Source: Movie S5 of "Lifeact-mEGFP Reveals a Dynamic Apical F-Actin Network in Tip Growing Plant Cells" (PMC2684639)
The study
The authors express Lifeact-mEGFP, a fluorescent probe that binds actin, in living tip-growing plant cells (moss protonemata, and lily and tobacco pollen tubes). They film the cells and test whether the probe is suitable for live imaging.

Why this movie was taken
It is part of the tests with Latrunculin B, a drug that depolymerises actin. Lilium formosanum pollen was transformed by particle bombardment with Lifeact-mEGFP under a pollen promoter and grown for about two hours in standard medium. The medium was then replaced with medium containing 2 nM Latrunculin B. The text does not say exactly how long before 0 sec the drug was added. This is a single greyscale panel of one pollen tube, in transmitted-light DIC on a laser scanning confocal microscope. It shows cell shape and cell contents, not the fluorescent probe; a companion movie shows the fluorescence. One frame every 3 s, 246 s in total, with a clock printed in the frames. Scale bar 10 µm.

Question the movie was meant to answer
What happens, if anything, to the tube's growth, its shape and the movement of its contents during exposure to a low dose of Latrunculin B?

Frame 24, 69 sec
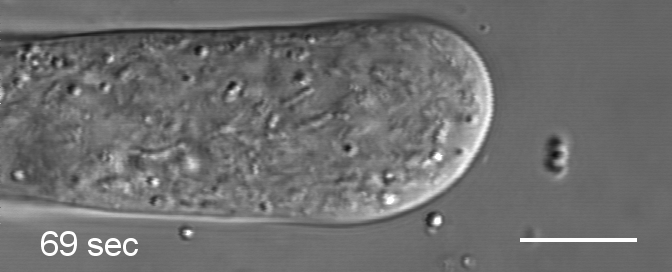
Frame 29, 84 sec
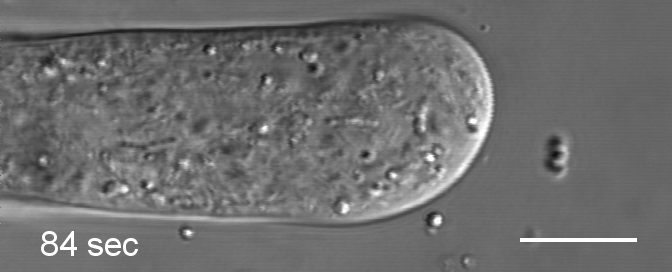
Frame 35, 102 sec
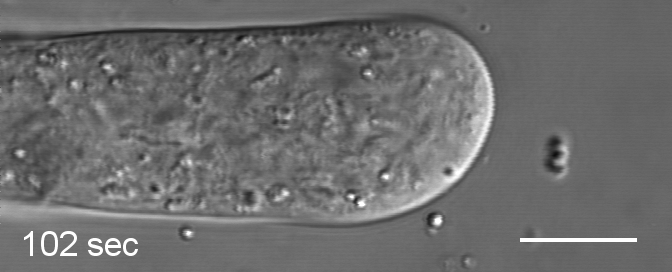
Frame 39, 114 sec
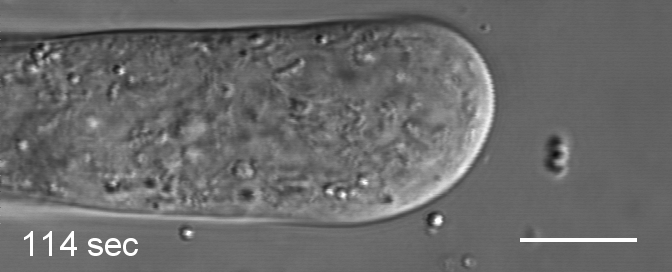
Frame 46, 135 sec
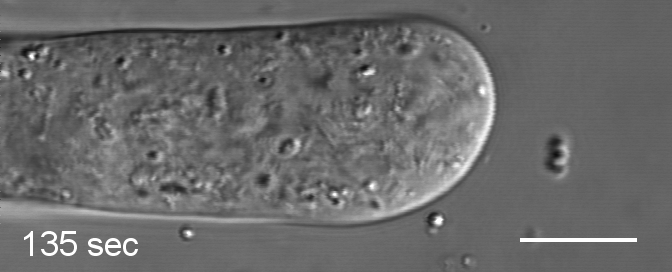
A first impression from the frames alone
One organelle glides about 11 µm round the inner dome, hugging the apical cortex and speeding up as it leaves the apex. Seen: what looks like a single dark granule stays within about 2 µm of the wall while moving from beside the apex to the flank between 84 and 114 s. It covers about 5 µm in the first 18 s and nearly 6 µm in the next 12 s, peaking near 0.8 µm/s. A bright granule slides the same way at about 201-216 s, and another slides the opposite way, toward the apex, at 243-246 s. Known: in healthy lily tubes large organelles normally turn back behind the clear zone and do not tour the extreme apex. Inference: in this nearly arrested tube the apical cortex may have become a transport surface. The companion movie shows actin signal lining the apex, which could be a myosin track that replaces the missing subapical collar. The alternative is passive circulation with a slow zone at the apex, which would also give the speed-up.

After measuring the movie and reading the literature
Granule slides round a drug-treated pollen tube tip
In one lily pollen tube stalled by an actin drug, one granule slid about 11 µm along the inside of the rounded tip in uneven steps and then nearly stopped, in a zone large organelles normally do not enter; what moved it is not known.

What could not be tested comes first: there is no DIC movie of this tube before the drug, no inert tracer and no motor inhibitor, so the cause of the movement is open. Everything below concerns two granules in one tube.

In a growing lily pollen tube, large organelles turn back below the tip, and the untreated stills in Figure 3C show a smooth, empty dome. In this drugged tube the authors report that the clear zone collapses, the fringe is lost and streaming continues without its fountain pattern. Granules near the apex are therefore expected.

The glide is real. A dark granule runs 10.9 µm along the arc between 84 and 114 s, 1.15-1.73 µm below the edge. Template matching repeats its steps, and an outside bead rules out drift. Only the link between frames 30 and 31 is weak. The reader's steady speeding up is partly the choice of window: a dark granule sat beside the apex for half a minute, then moved in jerks of up to 0.76 µm/s and nearly stopped again. A bright granule makes a shorter slide in frames 68-73; the reverse slide is one frame pair.

What moves it is nearly a draw. It outpaced the median cortical neighbour in 8 of 10 steps and the deeper layer in 10 of 10, and no cortical neighbour approached its fastest step. That favours individual transport. But it was chosen for being conspicuous; in half its steps many neighbours moved about as fast; the cytoplasm drifted the same way early on; and flow 3-5 µm inward rises and falls with its steps (r 0.74, p 0.013), though the layers closer to it do not. Passive carriage therefore stays a strong rival.

The idea that the apical cortex became a transport surface did badly when tested. Across the whole movie, spots near the wall are the slowest: 10% of 413 steps reach 0.4 µm/s, against 21-24% deeper, and the fast ones on the dome go both ways. The granule did not move faster where Lifeact was brighter. In its favour, the path lies against the actin shell and Figure S1 shows filaments round the dome; Figure 6D shows a bundle round the apex of a stalled tube without the drug, so such filaments need not be a drug effect.

I conclude that this is one well-tracked example of a known state, organelles straying into the tip after the barrier is lost. New is only the path of one granule; two older latrunculin papers could not be read.

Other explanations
Passive carriage by flow or an eddy, about 42%. For: points (a)-(c) in the best explanation. Against: the layers nearest the granule do not track it, and flow rises only 0.36 µm/s per 1 µm/s of granule speed in the deep layer. A narrow jet cannot be excluded at 3 s sampling. Apical cortex as a new or replacement transport surface (the reader's idea), about 6%. Tested over the whole movie and came out against: distinct spots at 0.9-2.2 µm depth are the SLOWEST layer (median 0.09 µm/s, 10% of 413 steps at 0.4 µm/s or more) against 0.17-0.23 µm/s and 21-24% deeper; fast tangential steps by the dome cortex are few and run both ways (13 toward the lower flank, 8 the other way, of 299); speed does not rise with local Lifeact (Spearman -0.64, p 0.048; -0.57, p 0.089 with the signed-arc variant). For: the path hugs the inner face of the actin shell, and Figure S1 shows filaments curving round the dome. Several granules crossing focus, about 2%: scores 0.83-0.98 from frame 31 on. Drift or growth: excluded by the bead.

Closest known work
Nearest: PMC2684639 (opened, source): same tube, clear zone collapsed, disorganised streaming, cortical filaments. Left as new: only the path and step speeds of one granule. PMC5371762 (opened, passages): lily; the fringe degrades early under LatB or KCN with loss of the clear zone while streaming continues; no tracking. PMC7744591 (opened, passages): large ARA7 endosomes reverse at the subapex, small RabA4b vesicles run to the tip on cortical bundles, apical actin bars large organelles; so invasion is expected when it is lost. PMC4287052 (opened, passages): large organelles do not enter the normal tip. PMC6258422 (opened, passages): formin mutants alter apical vesicle traffic; vesicles only. PMC10346980 (opened, passages): Myo11C1/C2 move lipid droplets in Arabidopsis pollen; latrunculin slows them; no apical gliding in the passages read. Not readable: Gibbon 1999 (PMC144132) and a guessed id for Vidali 2001; an earlier description there is not excluded.

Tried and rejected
Block matching without a forward-backward check: too noisy, redone with a check and the granule masked. Speed against local Lifeact: negative, so no support for a track. Granule shadow in the Lifeact companion: none usable. Arc-time kymograph of the dome: a few distinct streaks, several near-stationary granules. Whole-movie spot speeds by depth: cortical layer slowest; the detector did recover the granule (15 detections). Eight literature searches: no tracked organelle circling a pollen apex found.

